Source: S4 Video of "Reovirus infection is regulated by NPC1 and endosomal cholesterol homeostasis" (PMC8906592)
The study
The authors ask whether NPC1, a cholesterol transporter of late endosomes and lysosomes, has a role in reovirus infection. They compare human brain microvascular endothelial cells (HBMECs) that are wild-type, lack NPC1, or lack it and have it added back.

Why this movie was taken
It is the wild-type case; matching movies show the other two lines. Virions labelled with Alexa 647 (10,000 particles per cell) were adsorbed at 4°C for 45 min to synchronise infection, the inoculum was replaced with fresh medium, and cells were filmed by fluorescence microscopy about every 25 s from 0 to 36 min. This is a computer tracking display made from that film (Icy spot detector), not raw fluorescence. The green outline is the cell contour drawn as the region of interest. Lines are particle tracks, coloured by time from yellow (0) to red (36 min). Small circles probably mark spots detected at the current time; the paper does not explain them or the white ones. Scale bar 10 µm.

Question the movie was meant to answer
How do individual virus particles move in a wild-type cell during this period, where and when?

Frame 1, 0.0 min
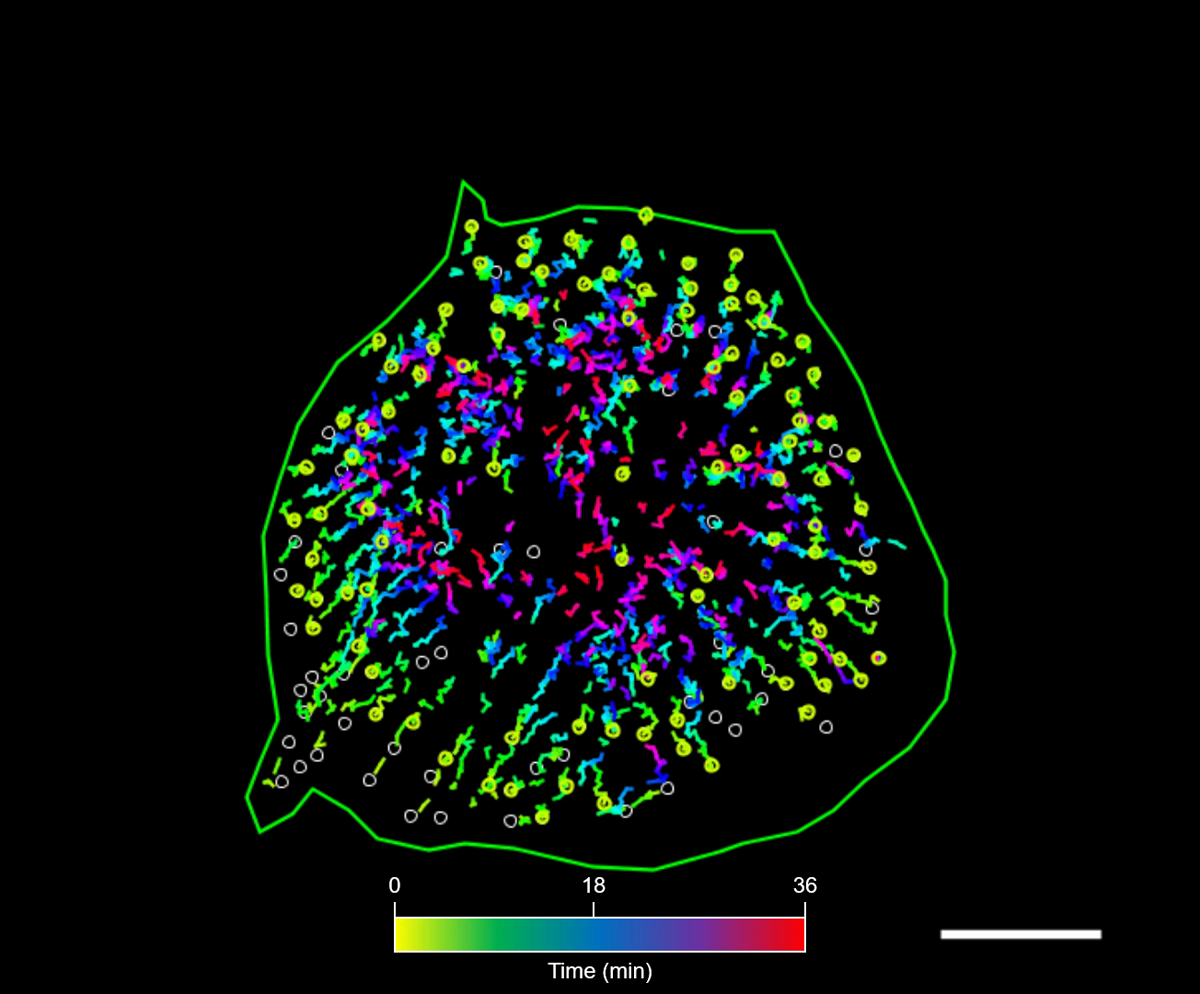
A wild-type brain endothelial cell has just been released from the cold with reovirus bound to it. At 4°C virions can attach but endocytosis is blocked, so fresh medium, presumably warm, should start uptake nearly in step. From other work, reovirus binds sialylated glycans and JAM-A, enters largely by β1-integrin- and clathrin-dependent endocytosis (PMC8041799), and travels through endosomes along microtubules with dynein. In late endosomes, cathepsins strip the outer capsid, and the core then reaches the cytosol (PMC7065821). NPC1 exports cholesterol from late endosomes and lysosomes, so its loss could disturb this route; this cell provides the wild-type pattern.

At time zero the detected particles sit mostly in a broad outer zone of the cell, with few over the centre. Brightfield of the same cell (S1 Video) shows it still well spread, its granular cytoplasm filling most of the outline, the nucleus below and beside the centre, and virus mainly in a rim outside a ring of refractile droplets. These virions are probably still at the plasma membrane, though a flat projection cannot show this. The display already carries the whole film's tracks: early segments lie mainly toward the periphery, often pointing radially, while late ones cluster deeper in, many short and tangled. The virus population therefore shifts inward. Dynein-driven endosomes could do this, but so could flow of the surface or contraction of the whole cell, which a fixed, drawn outline would hide.

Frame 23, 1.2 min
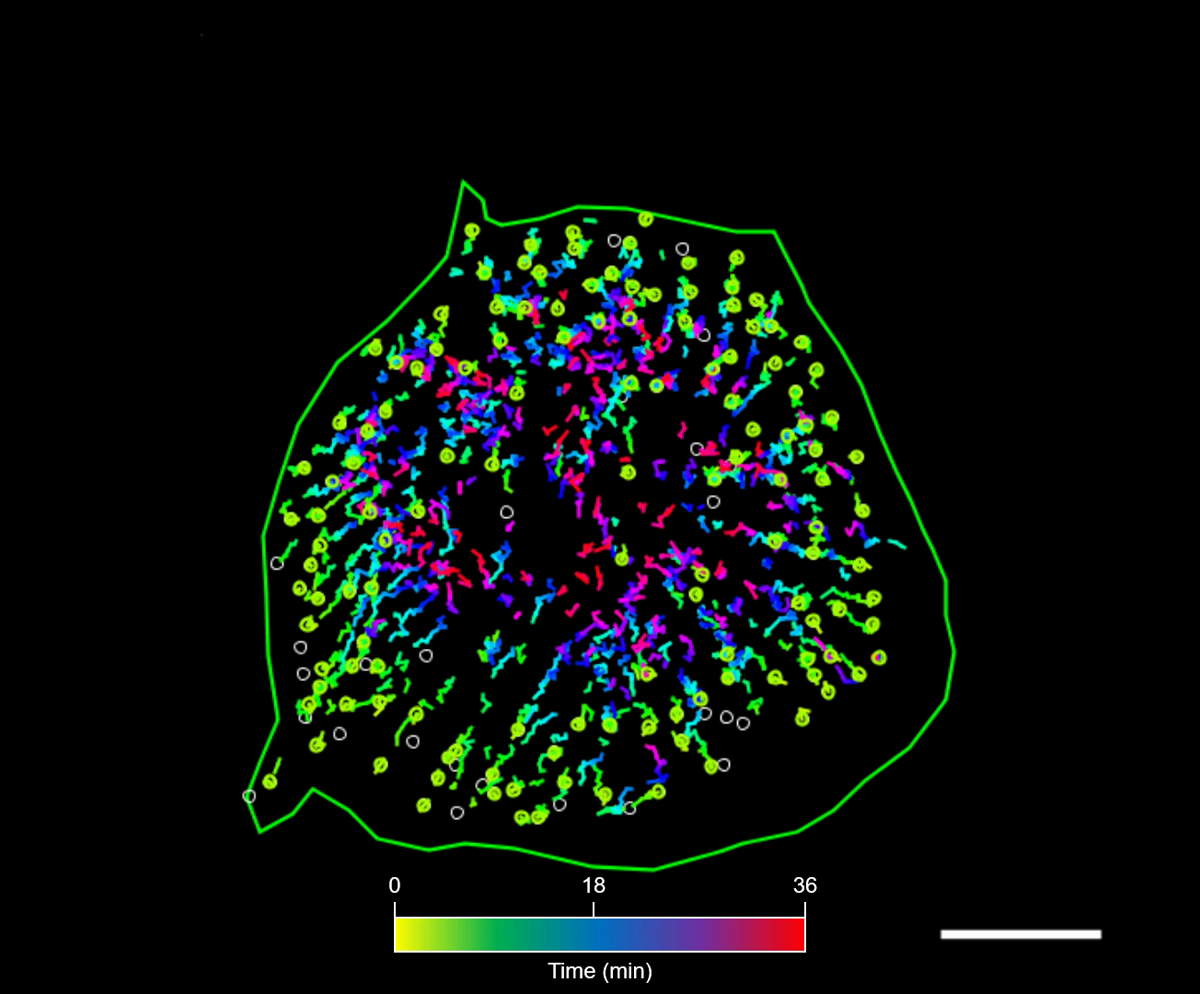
The bound viruses have scarcely begun to travel. Most tracked particles shift by less than about half a micrometre in 1.2 min, some slightly inward and others sideways or outward, so no shared direction is visible yet. That slow, unbiased jitter fits virions still tethered to receptors at the plasma membrane or waiting in forming endocytic pits. Motor-driven endosomes often move at around a micrometre per second in other cells, although frames 25 s apart would blur brief runs. If the medium is warm, membrane and coat machinery are probably only now regaining activity.

A few particles do more: one near the pointed lower corner of the cell moves roughly 1 µm toward the interior, whether along the surface or already inside a vesicle. More marked particles now have tracks along that lower margin, while unfilled white circles become fewer. This is probably detections being linked into tracks, not new virus arriving, since the inoculum was removed. The cell centre remains nearly free of tracked virus.

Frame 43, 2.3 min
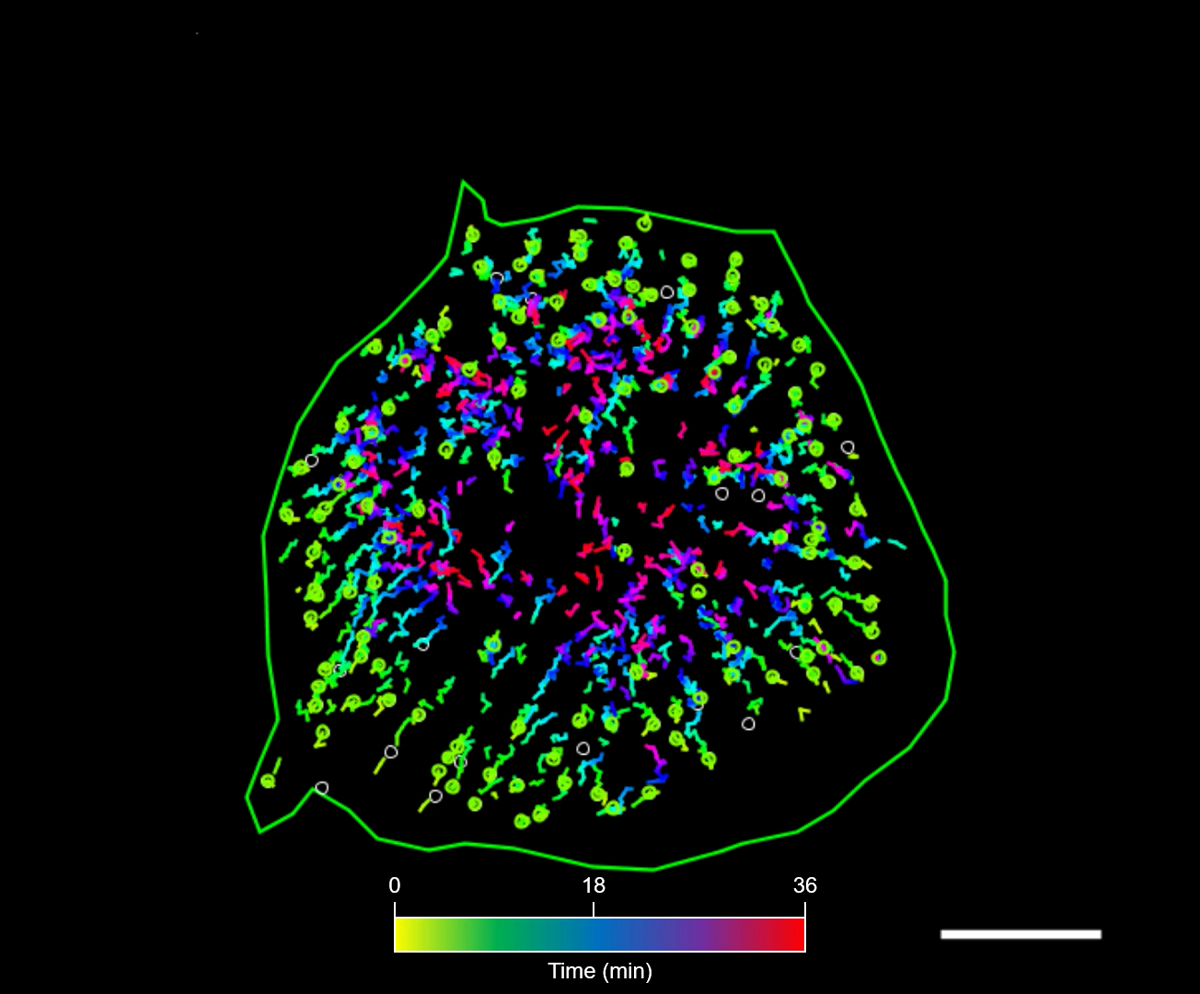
Viruses near the cell margin are starting to drift inward, though slowly and not all together. Behind the pointed lower corner, several particles advance about 0.5 to 0.9 µm toward the interior in 0.9 min, two of them in steady steps, while others nearby barely move. Elsewhere at the edge, shifts remain small and mixed, some sideways or slightly outward, and the centre stays sparsely occupied.

At below about 20 nm/s, this drift is far slower than a continuous dynein run, which carries reovirus at about 0.9 µm/s in axons (PMC7065821). It could be virions on the surface, coupled through their receptors to actin flowing rearward, as seen with papillomavirus (PMC2518865), or early endosomes making short runs between pauses. The cell itself may also be pulling its margin in: in brightfield of the same cell (S1 Video), the granular cytoplasm behind this corner recedes by about half a micrometre meanwhile.

Some tracks near the lower margin already stop. Two end at a white circle, so white probably means a spot outside any current track, not only one awaiting linkage. An ended track therefore need not mean uncoating or loss of virus.

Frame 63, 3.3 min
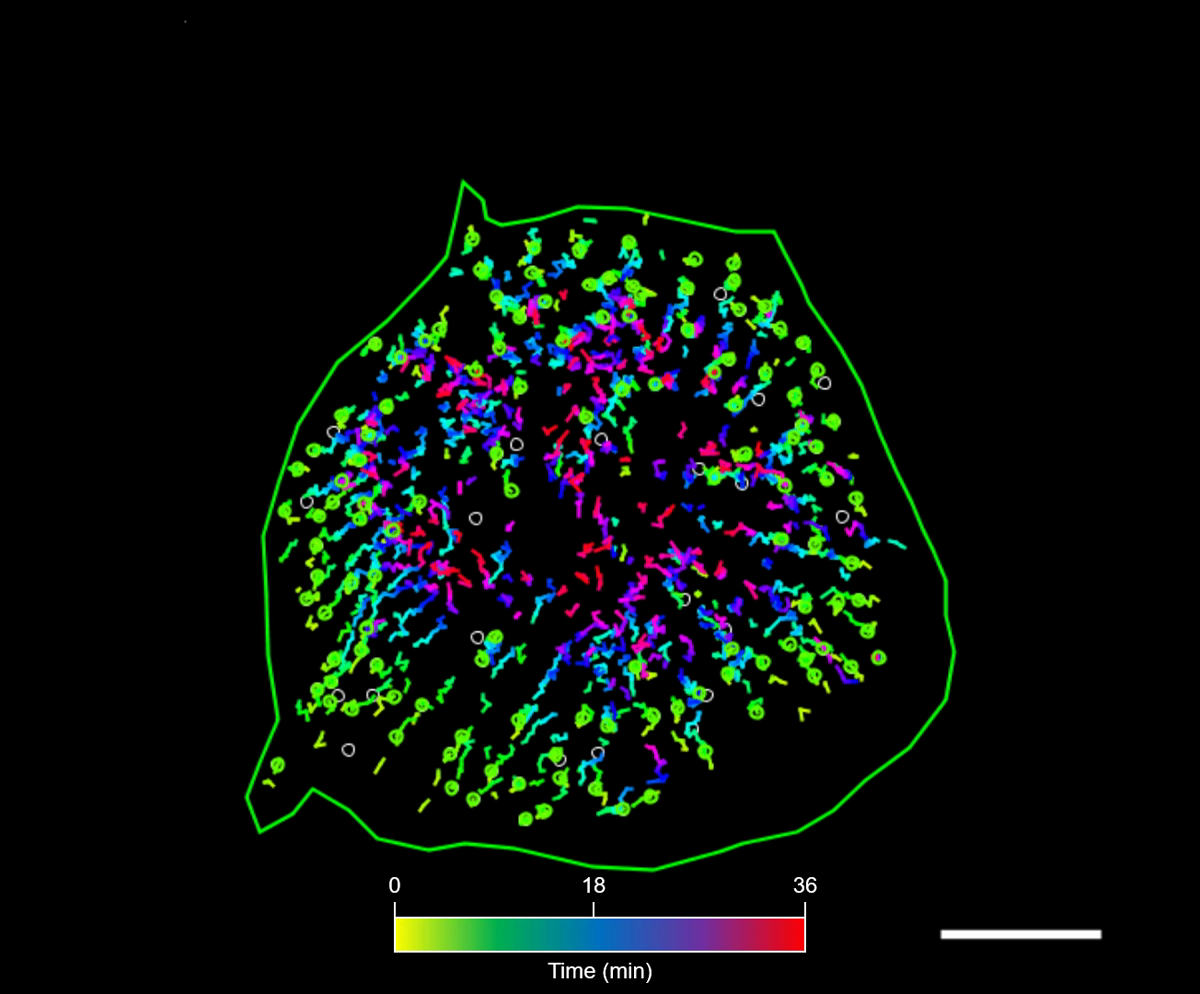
Virus is now moving inward more steadily in the sector behind the pointed lower corner, and the cell is withdrawing its cytoplasm there at the same pace. Several particles advance about 0.7 to 1.2 µm toward the cell interior in one minute, along roughly parallel paths, while most near the upper margin and several at the lower edge barely shift. In brightfield of the same cell (S1 Video), the edge of the granular cytoplasm in this sector recedes by about 1 µm over the same minute. Parallel drift at up to 20 nm/s therefore fits virus carried in with a retracting margin, whether on its surface, coupled to retrograde actin flow, or just inside it. Short dynein-driven runs averaged with pauses could contribute but are not needed to explain it.

One spot that lay just beyond an ended track now starts a new track along almost the same line. One virus was therefore probably split into two tracks, so individual journeys may be longer than the segments suggest. Tracks also end near the centre, while isolated unlinked spots appear there; with no endosome or capsid-state marker, neither shows arrival in late endosomes or uncoating.

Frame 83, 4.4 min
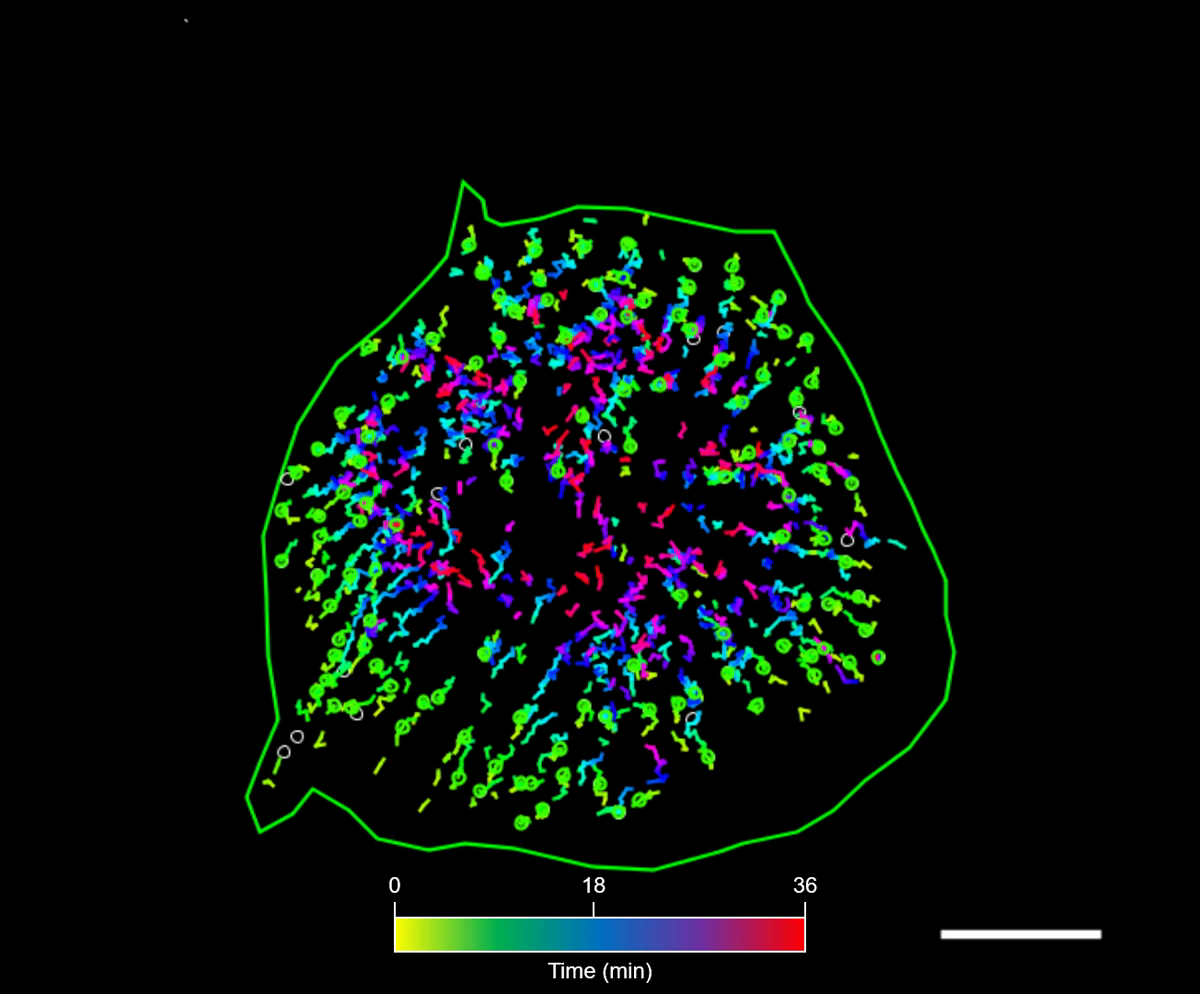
The inward drift behind the pointed lower corner continues but is no faster, and it still does not involve the whole cell. Several viruses there and along the lower margin advance about 0.5 to 0.8 µm in 0.9 min, roughly 9 to 14 nm/s, along parallel paths. Others farther along the lower margin slip slightly outward or sideways, and most at the upper margin hardly move. The granular cytoplasm has now visibly drawn back from the corner in brightfield of the same cell (S1 Video), by about 1 µm in this interval, so local retraction is enough to account for the sector-wide drift. Retrograde actin flow may be part of the same process; no long directed run appears.

The particle inside the pointed corner loses its track, but two unlinked spots now lie just ahead on its line, so it probably kept moving inward.

Two new tracks have begun near the cell centre and then shift only about 0.3 µm. No tracked particle was seen travelling there from the edge, so they may be virions on the upper surface coming into focus, or newly linked detections, rather than virus delivered to perinuclear endosomes.

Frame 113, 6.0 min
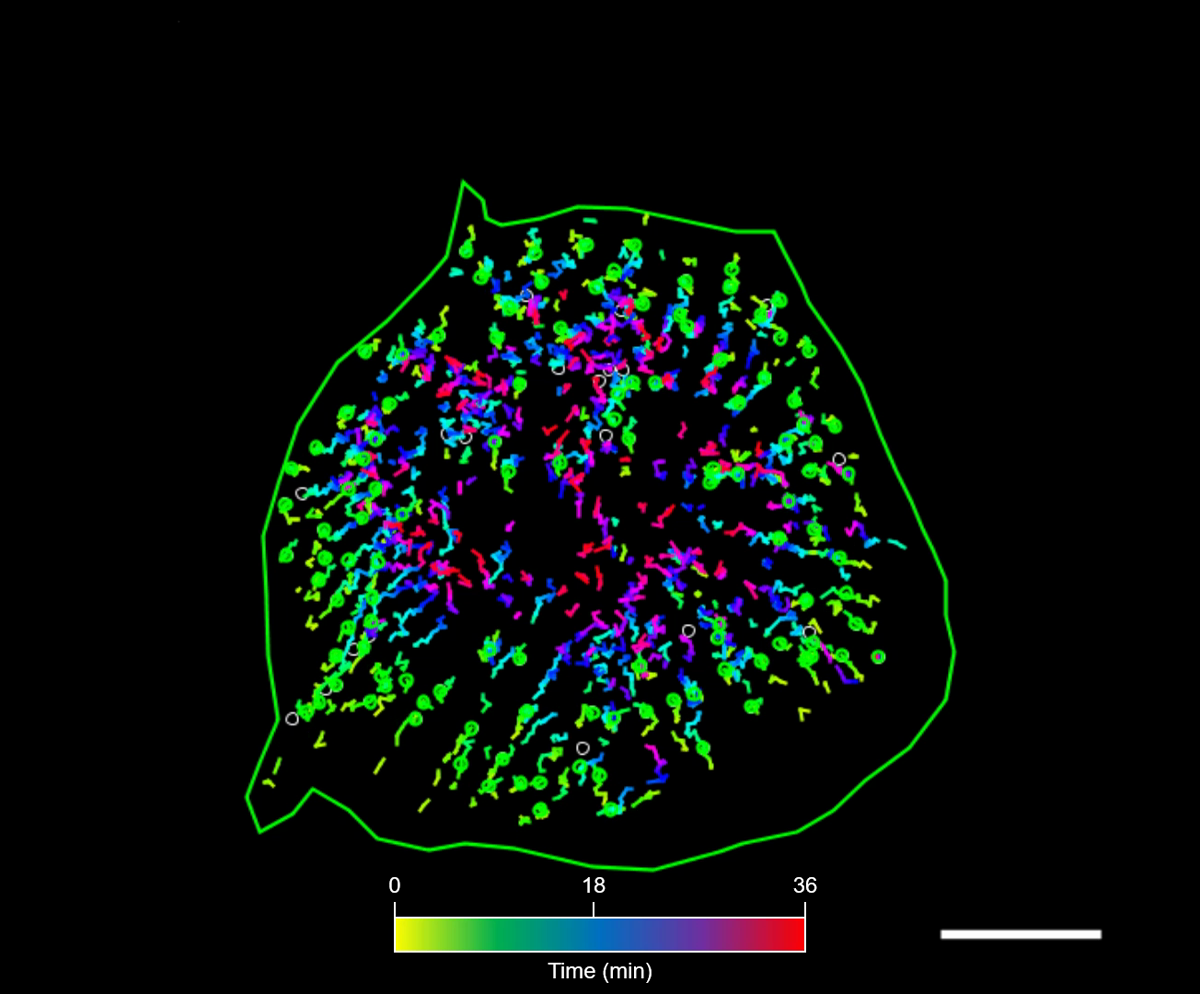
Slow inward drift of virus is now visible beyond the sector behind the pointed lower corner. Several particles there still advance about 0.7 to 1.1 µm in 1.4 min, near 8 to 13 nm/s, but some along the opposite side margin now move inward by similar distances. Most along the upper margin still shift less. Brightfield of the same cell (S1 Video) shows the granular cytoplasm still receding from the lower margin, so a contracting cell body is the simplest pull. Retrograde actin flow, or endosomes pausing on microtubules that converge near the nucleus, could add to it.

One possible exception crosses the sparsely occupied centre. An unlinked spot appears at three successive positions along a nearly straight line, over 2 µm apart each time, then has no clear counterpart. Weak fluorescence lies at all three positions. If it is one virus, it moved at roughly 80 to 90 nm/s, more like an endosome making motor-driven runs than contraction. With no track joining the spots, this remains tentative, but it suggests the tracker may miss the fastest particles.

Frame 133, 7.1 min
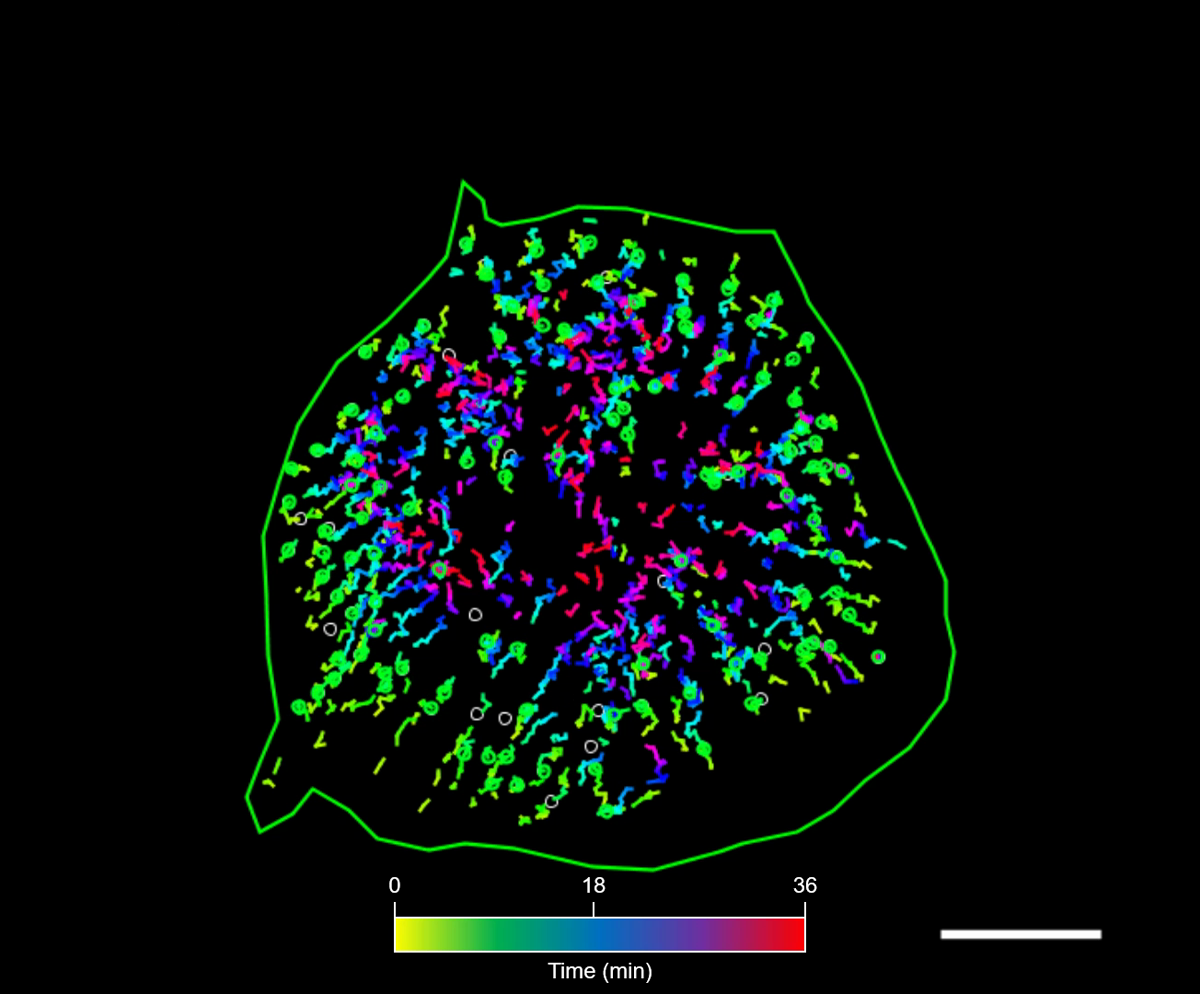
The cell is still carrying virus inward slowly, but neighbouring particles now behave quite differently. Behind the pointed lower corner and along the lower margin, several advance about 0.6 to 0.7 µm in 0.9 min, roughly 11 to 13 nm/s. On the opposite side, one moves about 0.7 µm inward while another just outside it stays fixed. That fixed spot also carries a late track segment, so it may be a virion held almost still throughout, perhaps on matrix or glass. Particles along the side margin above the pointed corner also barely move, although one deeper in advances by a similar amount. Uniform actin flow or an evenly shrinking cell would not easily explain such differences; retraction that is stronger in some sectors, uneven receptor coupling, or a mixture of surface virions and endosomes could.

Two tracked spots newly appear deep in the cell and stay almost still, with no visible journey from the edge. They could be paused endosomes or surface virions newly detected, so delivery is unproven. No long directed run is tracked, and the possible fast particle noted earlier gains no further support.

